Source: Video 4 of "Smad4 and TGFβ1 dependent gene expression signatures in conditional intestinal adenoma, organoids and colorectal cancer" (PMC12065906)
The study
The authors delete Apc, with or without Smad4, in mouse intestinal stem cells, grow organoids in Matrigel from the resulting caecal adenomas, and compare how the two genotypes respond to the ligand TGF-β1.

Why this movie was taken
It is one of four live recordings (Smad4 wild-type or Smad4 null, each untreated or given TGF-β1). By its number and the supplement's list, this is the Smad4-null (Apc also deleted) treated movie; the frames carry no label to confirm this. Single panel, greyscale transmitted light, no fluorescent marker; several organoids lie at different focal depths. Methods: 10× 0.3 NA objective, Z-stacks every 15 min for 6–18 h at 37.5 °C, 5% CO2. The dose for this movie is not stated (390 pM was the usual dose), nor is the delay between adding TGF-β1 and the first frame. No printed clock or scale bar.

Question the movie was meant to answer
How do the shape, size and integrity of Smad4-null adenoma organoids behave over the hours filmed with TGF-β1?

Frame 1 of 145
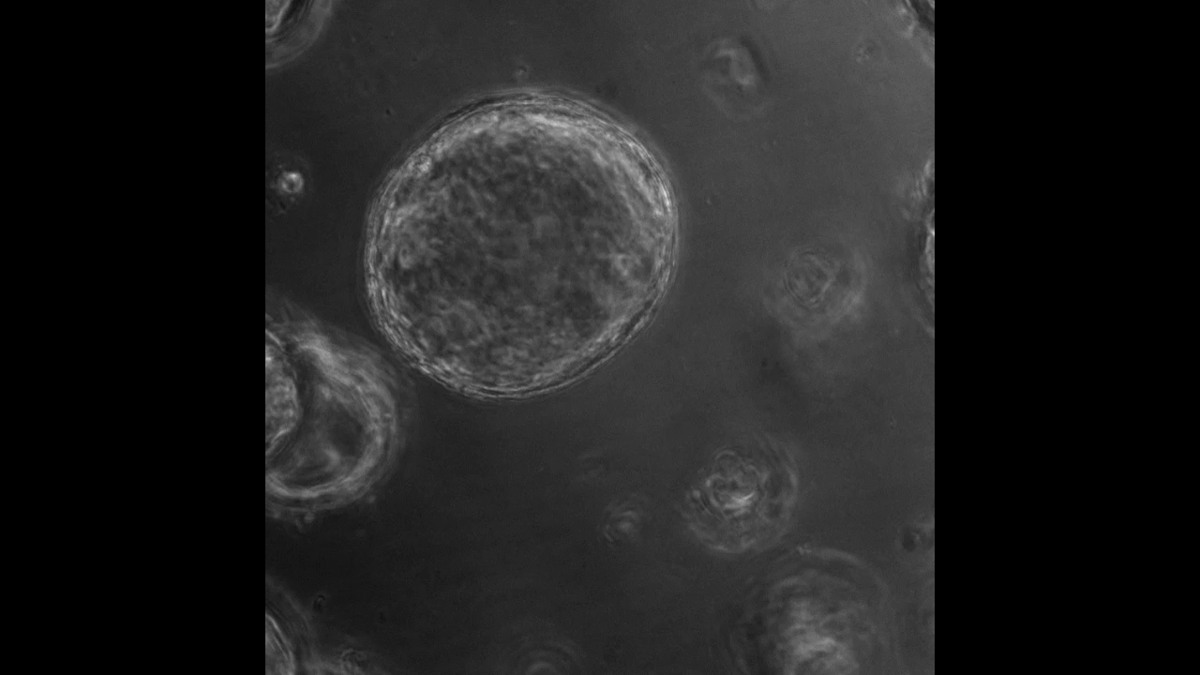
Each organoid here is a hollow ball of adenoma epithelium in Matrigel, with its cells' basal sides normally facing the gel and their apical sides facing a closed lumen. Loss of Apc stabilises β-catenin, so the cells keep a Wnt-driven, stem-like programme and, in other Apc-null cultures, typically form round cysts rather than budding crypts. Such cysts stay inflated because the epithelium pumps ions and water inward while tight junctions hold the fluid in; volume and outline therefore report on both secretion and barrier integrity.

TGF-β1 normally activates its receptors, which phosphorylate Smad2/3; these join Smad4 to drive genes that arrest or kill epithelial cells. If this is the Smad4-null movie, as its number suggests, that arm should be crippled, though Smad4-independent signalling could persist. The test is whether the cysts survive the ligand intact.

At this point, the large central organoid looks intact and distended: its wall is thin and unbroken, its contour smooth and nearly round, without buds or shed cells around it. The mottled texture across its face is probably the epithelial sheet seen over the lumen. Smaller organoids lie nearby, many too far out of focus to judge. TGF-β1 may already have been acting for an unknown time, so this is not necessarily an untreated baseline.

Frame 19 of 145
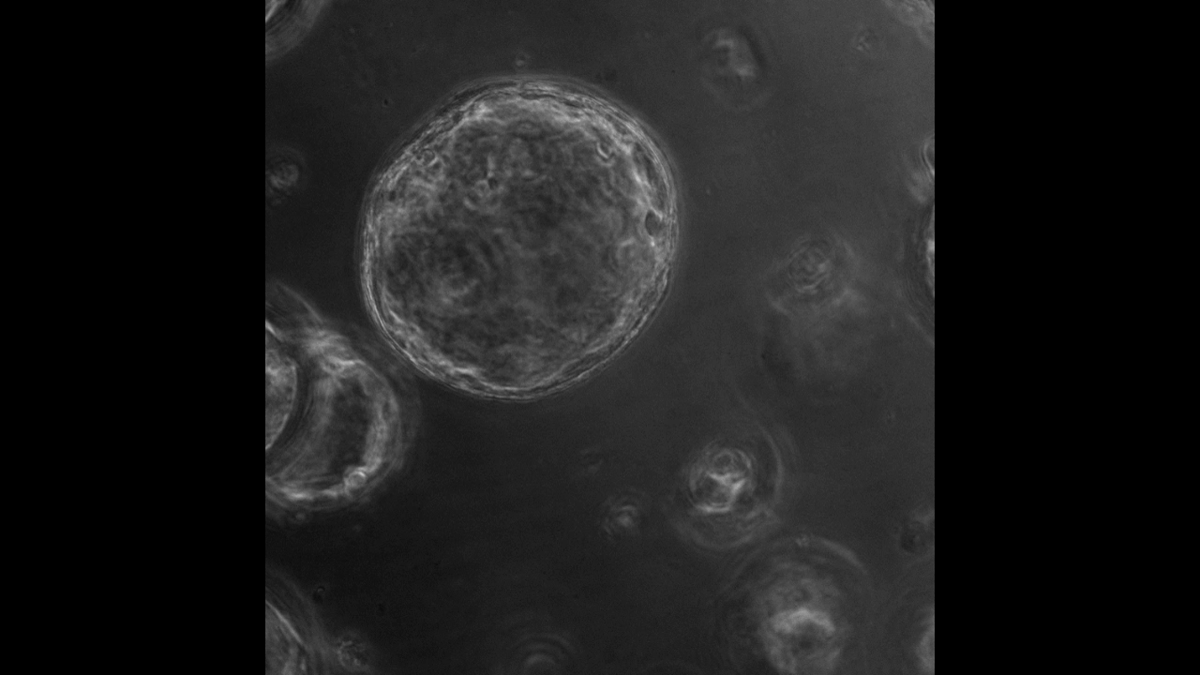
The large cyst is holding its fluid and probably gaining a little: its shorter axis lengthens by roughly 5% early in the interval and then levels off, so the organoid becomes rounder while its wall stays continuous. Continued secretion behind a sealed epithelium would explain this, although a shift in focal plane could account for part of so small a gain. There is no collapse or leakage here to suggest that TGF-β1 is breaking the barrier.

Individual cells within the wall are changing. By the later part of the interval, several rounded bodies stand out near the upper rim and a sharp dark oval appears in the side wall; both persist into the current frame. The rounded bodies could be cells in mitosis, which round up in epithelia, or dying cells being extruded. The oval may be a vacuole or a small fluid pocket between cells. Without a marker these cannot be separated, and refocusing may have revealed some of them.

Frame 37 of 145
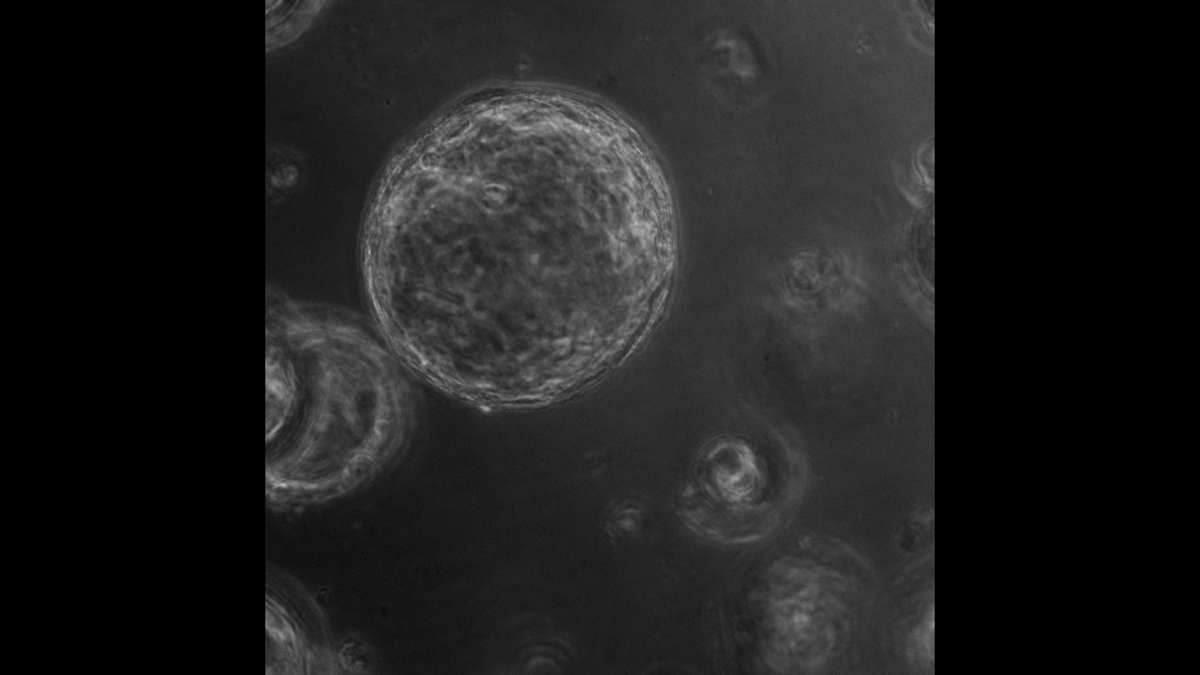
The large cyst is still holding its fluid, and it is now closer to a sphere. Between the two frames the flattened stretches at its upper-left and lower-right shoulders fill out, while its width hardly changes and its height grows by only a percent or two. That fits a sealed epithelium under lumen pressure, with cells sliding or stretching to even out tension, more than rapid growth. The wall stays continuous, so TGF-β1 has still caused no visible leak or collapse.

The dark oval in the side wall fades early and is gone about halfway through. A small fluid pocket may have closed, or the cell may have left the focal plane. A rounded body becomes distinct on the cyst's face early on and persists, as does one near the upper-left rim. The recording holds 73 different images, each shown for one to three frames, so at 15 minutes apiece it spans the stated 18 h. The body on the face has then lasted nearly two hours and the upper-left one longer, beyond most mitoses, so dying, extruded or arrested cells become more likely. They remain few, without widespread shedding.

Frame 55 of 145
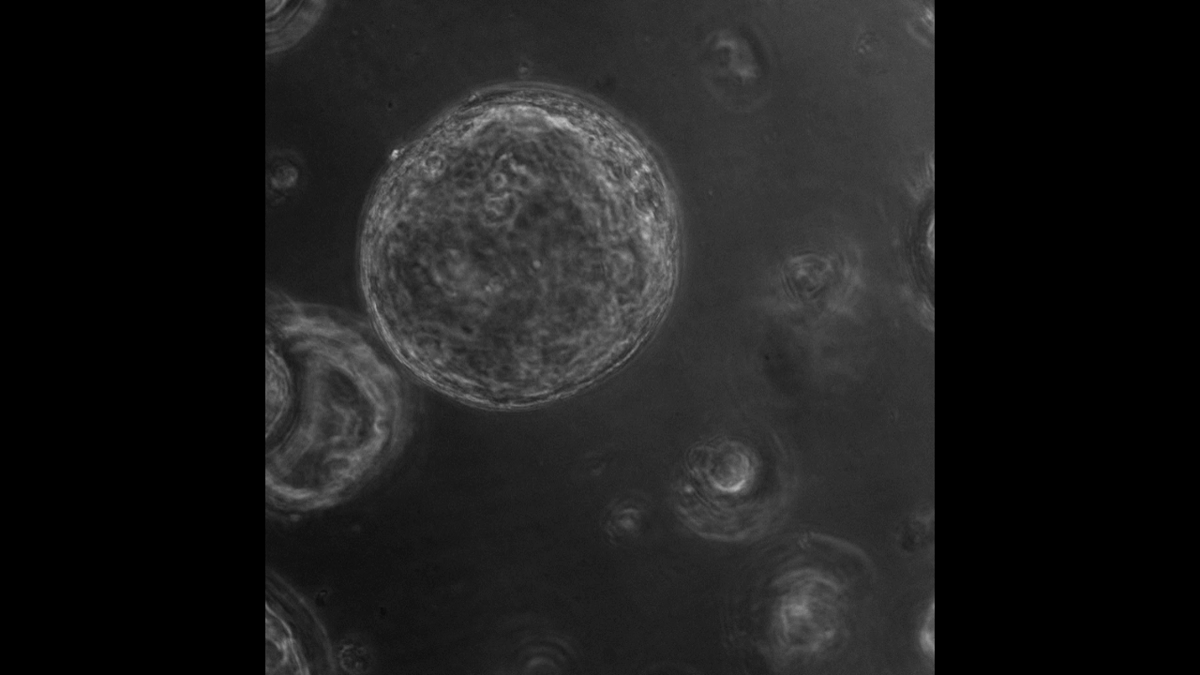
The large cyst has reached a steady size, with fluid entering about as fast as its wall gives way or leaks: its height is unchanged and its width differs by about 1%, too little to call growth. The wall stays continuous, so barrier failure under TGF-β1 is still not visible.

Local cell turnover is more evident. The rounded body on the cyst's face is joined by a smaller one and bright fragments, clearest late in the interval; a dying cell breaking up or neighbours being extruded is likely, though refocusing could contribute. The larger body has now lasted about four hours and the upper-left one about six, which makes an ordinary mitosis unlikely for either. A bright particle appears late on the outer surface near the upper-left body, perhaps a cell fragment.

The small organoid below and beside the cyst tightens around a compact, round core, and its outer rim draws in slightly. It may be losing fluid, but it is out of focus.

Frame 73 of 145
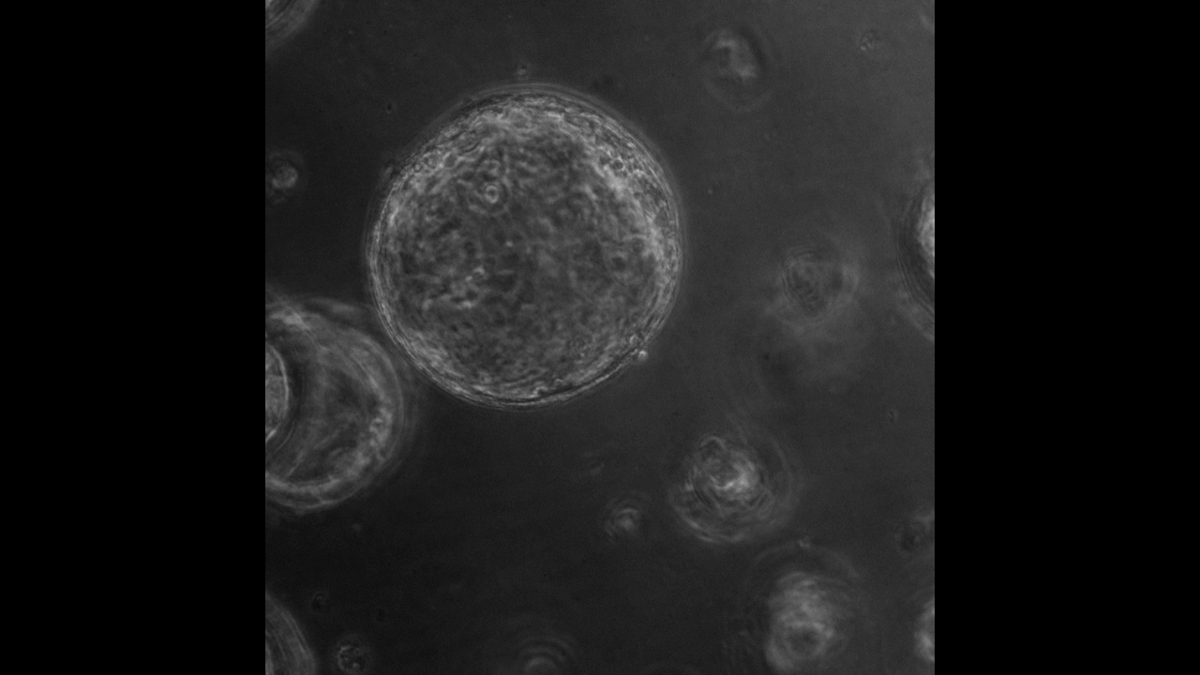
The large cyst is still sealed and essentially holding its volume. Its height is unchanged and its width falls by about 2% as the left flank draws in slightly, too little to separate a small fluid loss from focus drift. Its wall stays continuous, so there is still no sign of TGF-β1 breaching the barrier.

Turnover remains confined to single cells. The larger of the two bodies on the cyst's face tightens from a mottled disc into a small, sharp ring, while its partner blurs at the end. A condensing, dying cell is plausible, but refocusing could do the same. The upper-left surface particle fades mid-interval, and another appears late on the opposite, lower-right rim and persists, probably a cell fragment or debris outside the epithelium.

The small organoid below and beside the cyst loses its compact core, which becomes an irregular clump, while its outer rim barely moves. My earlier suggestion that it was losing fluid is therefore weakened; rearranging contents or changing focus fits better.

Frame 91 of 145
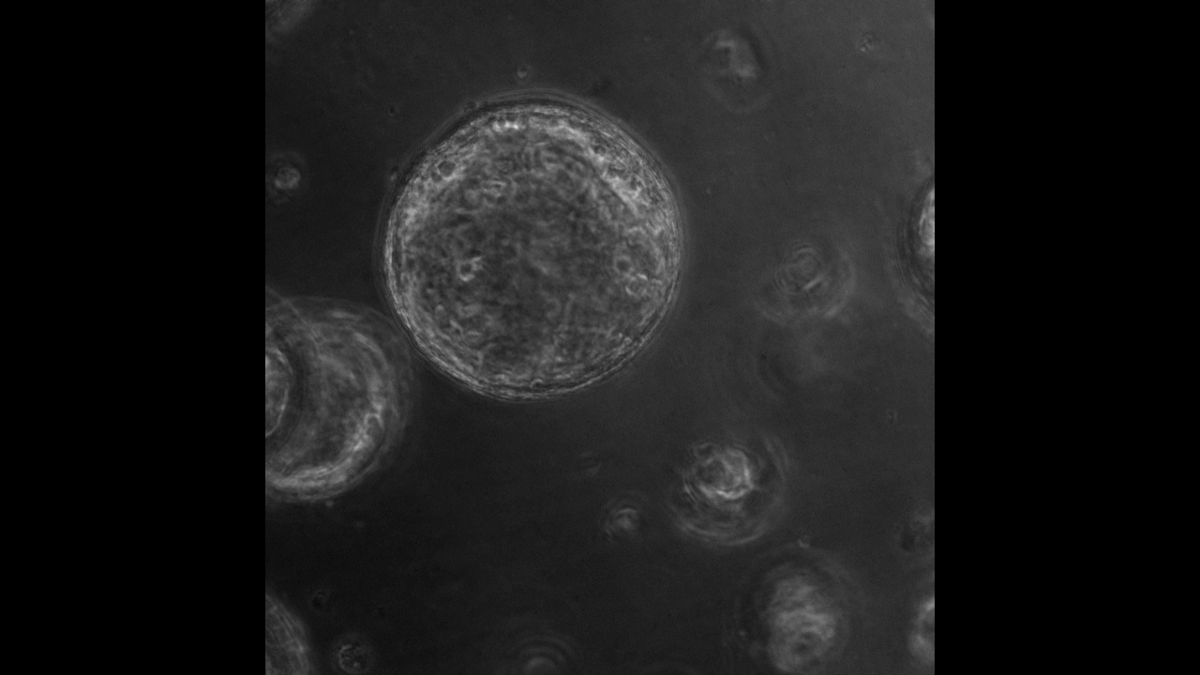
The large cyst is now losing volume, the first clear departure from its steady state. Both axes shorten by about 5% over some two and a quarter hours, mostly early in the interval, which for a near-sphere means roughly 14% less volume. The upper and left walls draw in while the right flank stays put, and the gap to a stationary particle above the cyst widens, so focus drift alone is a poor explanation. The slight narrowing I noted last time was probably the start of this.

The epithelium stays continuous and near-round, with its upper-left shoulder flattening temporarily. This fits slow leakage, reduced secretion or wall contraction. TGF-β1 need not be responsible: in the companion recording of untreated wild-type adenoma organoids, the main cyst lost about a quarter of its volume in one step and then refilled.

Two rounded bodies become distinct on the right flank late on, and those at the upper left persist. They may be dying or dividing cells, but shedding stays sparse. The small organoid's core loosens, then compacts again, which favours shifting contents or focus over progressive collapse.

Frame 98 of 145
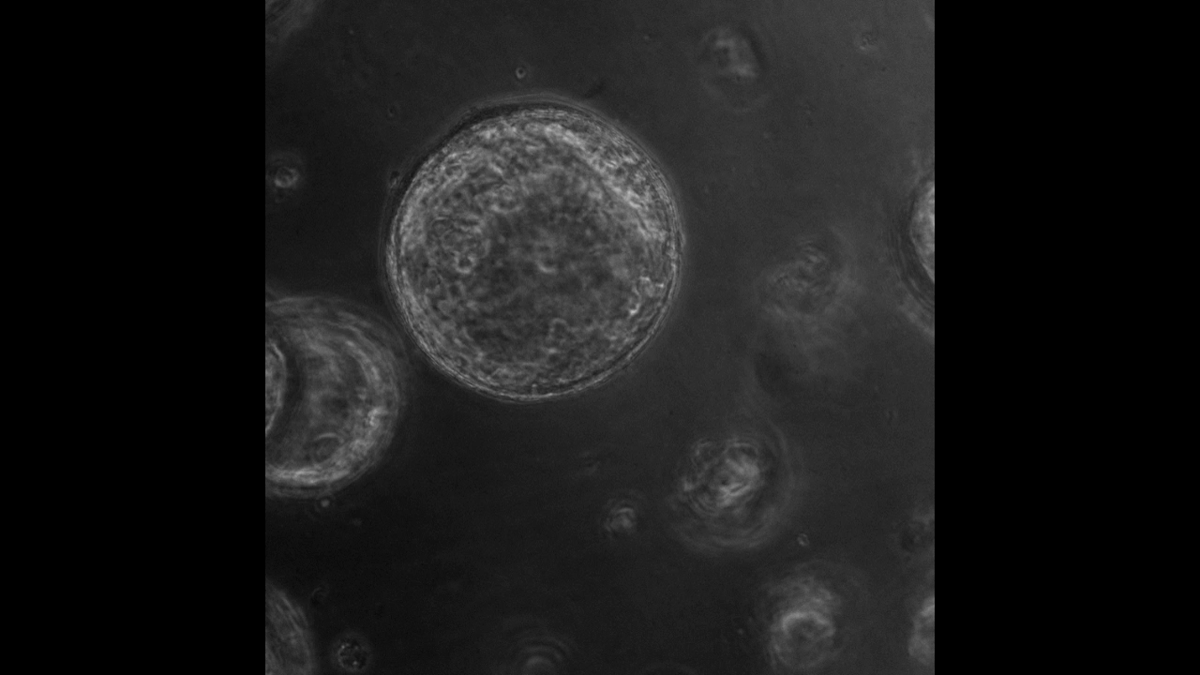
The large cyst's volume loss has slowed almost to a stop, so fluid entry and exit are probably close to balance again. Neither axis shortens by more than 1–2%, with the upper-left shoulder flattening inward late in the interval while the right and lower walls hold. So small a change could include a focal shift. A local drop in wall tension or mild contraction would fit the uneven outline. The wall shows no gap, but a leak only a cell or two wide could be hidden in it, so its smooth look does not prove a sound barrier.

Single cells keep changing. The two rounded bodies on the right flank lose their outlines early, and small bright irregular pieces lie there at the end. That order suits dying cells fragmenting, but division or refocusing remains possible. The ringed body on the left face blurs and returns, so its disappearance was optical rather than clearance.

The neighbouring organoid to the lower left draws in slightly at its near edge, and a round body becomes visible within it late on, perhaps an extruded cell. None of these small changes can be assigned to TGF-β1.

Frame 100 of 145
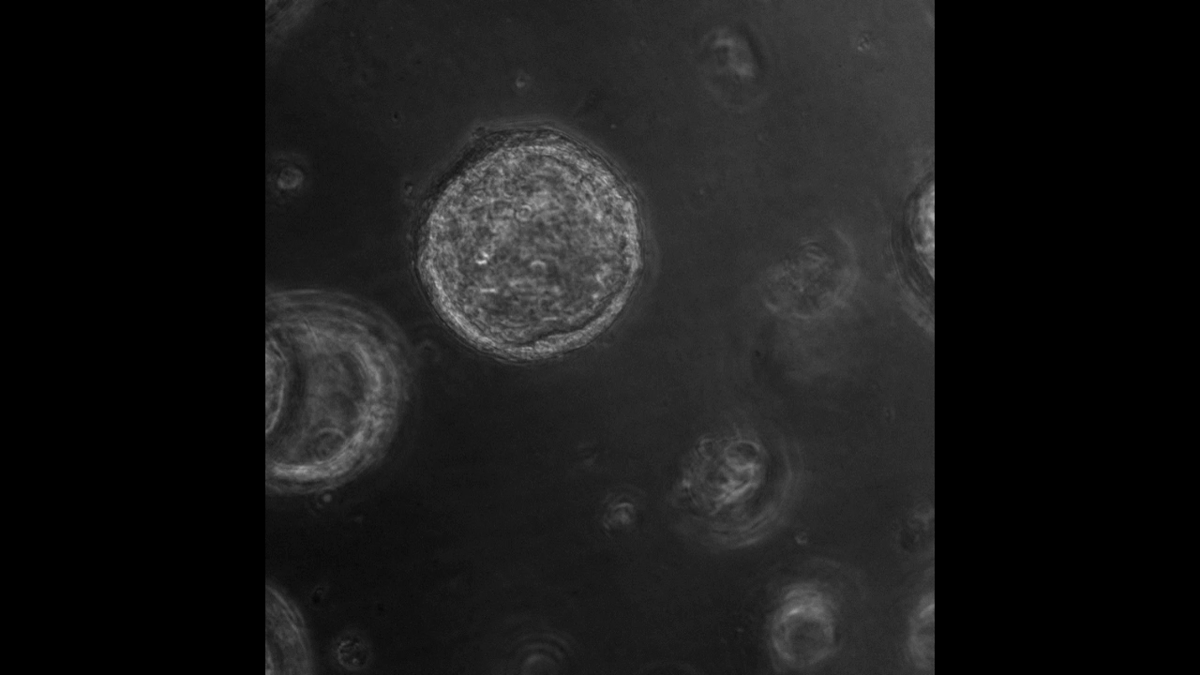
The large cyst has abruptly deflated. Both axes shorten by just over a quarter between two successive images, so about 60% of its volume goes within 15 minutes. Neighbouring organoids keep their size, ruling out a change of focus or scale. Reduced secretion alone would be unlikely to act this fast, so the epithelium has probably opened somewhere and let pressurised lumen fluid out. No hole is visible, but a faint curved film now stands off the right flank, where none showed before; it might be a surface layer peeled from the retreating wall, or a blister near the leak.

The sheet behaves like a stretched elastic shell released from load: its cells probably shorten sideways and become taller, leaving a thicker wall along the lower and right sides. The outline turns slightly angular, and a dark crease along the lower-right inner margin suggests buckling. Structures close to the cyst shift toward it more than distant ones do, probably because the attached gel relaxes inward.

The wall otherwise remains cohesive, without mass shedding. TGF-β1 is not needed for such a collapse: in the companion recording of untreated Smad4-null organoids, the largest cyst lost about half its volume in one image step, and a second also deflated suddenly.

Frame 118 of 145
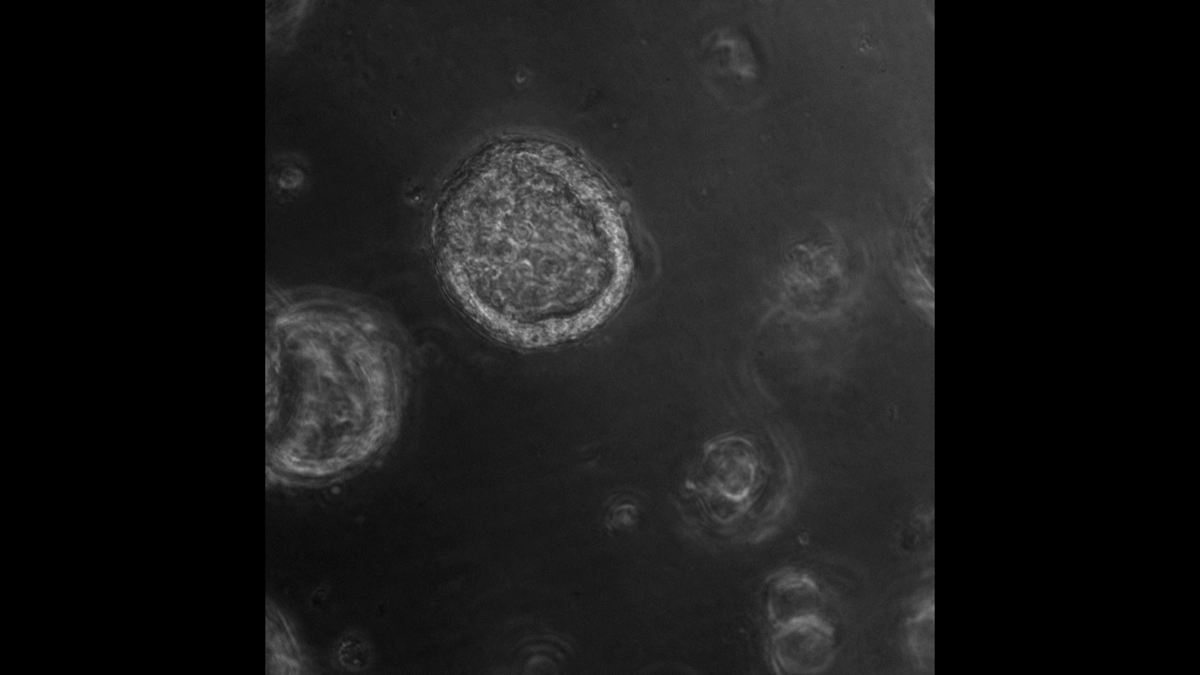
The large cyst keeps shrinking after its sudden collapse, but far more slowly. Its width falls by about 13% and its height by 7% over roughly two and a quarter hours, equivalent to about a third of its remaining outer volume. It shows no sustained refilling, so any resealing has not yet restored net inward secretion. Continued leakage, with the epithelium contracting around a depressurised lumen, is likely.

The wall thickens clearly along the right and lower sides from mid-interval onward. Cells there are probably shortening sideways and growing taller as tension falls, rather than adding mass. The inner crease softens at first, then returns as the lumen margin becomes uneven, consistent with renewed buckling. The outer layer stays cohesive; one rounded body on its right rim late on could be an extruded cell. The film off the right flank grows more distinct and holds its place while the wall retreats from it, so the gap beneath it widens.

The small organoid near the bottom right changes from one bright-capped ring to two adjoining rings. Constriction into two lobes or out-of-focus rearrangement could explain this; fission is not established, nor is TGF-β1's role.

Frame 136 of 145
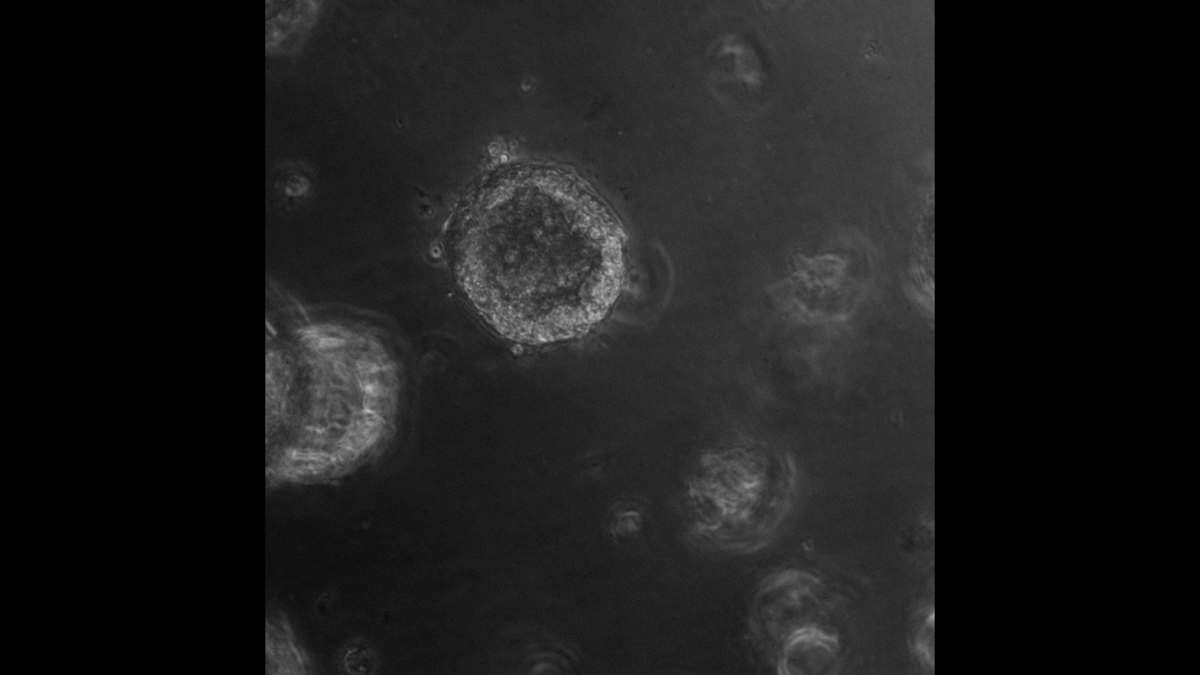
The large cyst is turning from a fluid-filled shell into a thick-walled ball. Its width falls by about 11% and its height by about 15%, while the visible lumen narrows by about a fifth as the wall thickens inward by roughly a third. The shrinkage is gradual, which fits continued fluid loss with cells shortening sideways and growing taller; a changing optical section may exaggerate the thickening. It still shows no refilling.

Shedding is now more evident. One rounded body becomes clear on the upper rim midway, a second joins it, and they become a small cluster; others appear on the left and lower edges. Cells extruded basally, probably dying, are likely, though material escaping through a leak is possible. On the right flank the faint film rounds out into a dome, with a small body at its base, which suits a blister or a detached outer layer. The epithelium remains cohesive.

The neighbour to the lower left draws in abruptly late on, within one 15-minute step, probably a second deflation, so volume loss is no longer confined to one cyst. The bottom-right organoid's upper ring broadens and blurs, weakening my suggestion of constriction. Untreated Smad4-null cysts in the companion recording also thicken and gather rounded bodies hours after collapsing, so neither change requires TGF-β1.

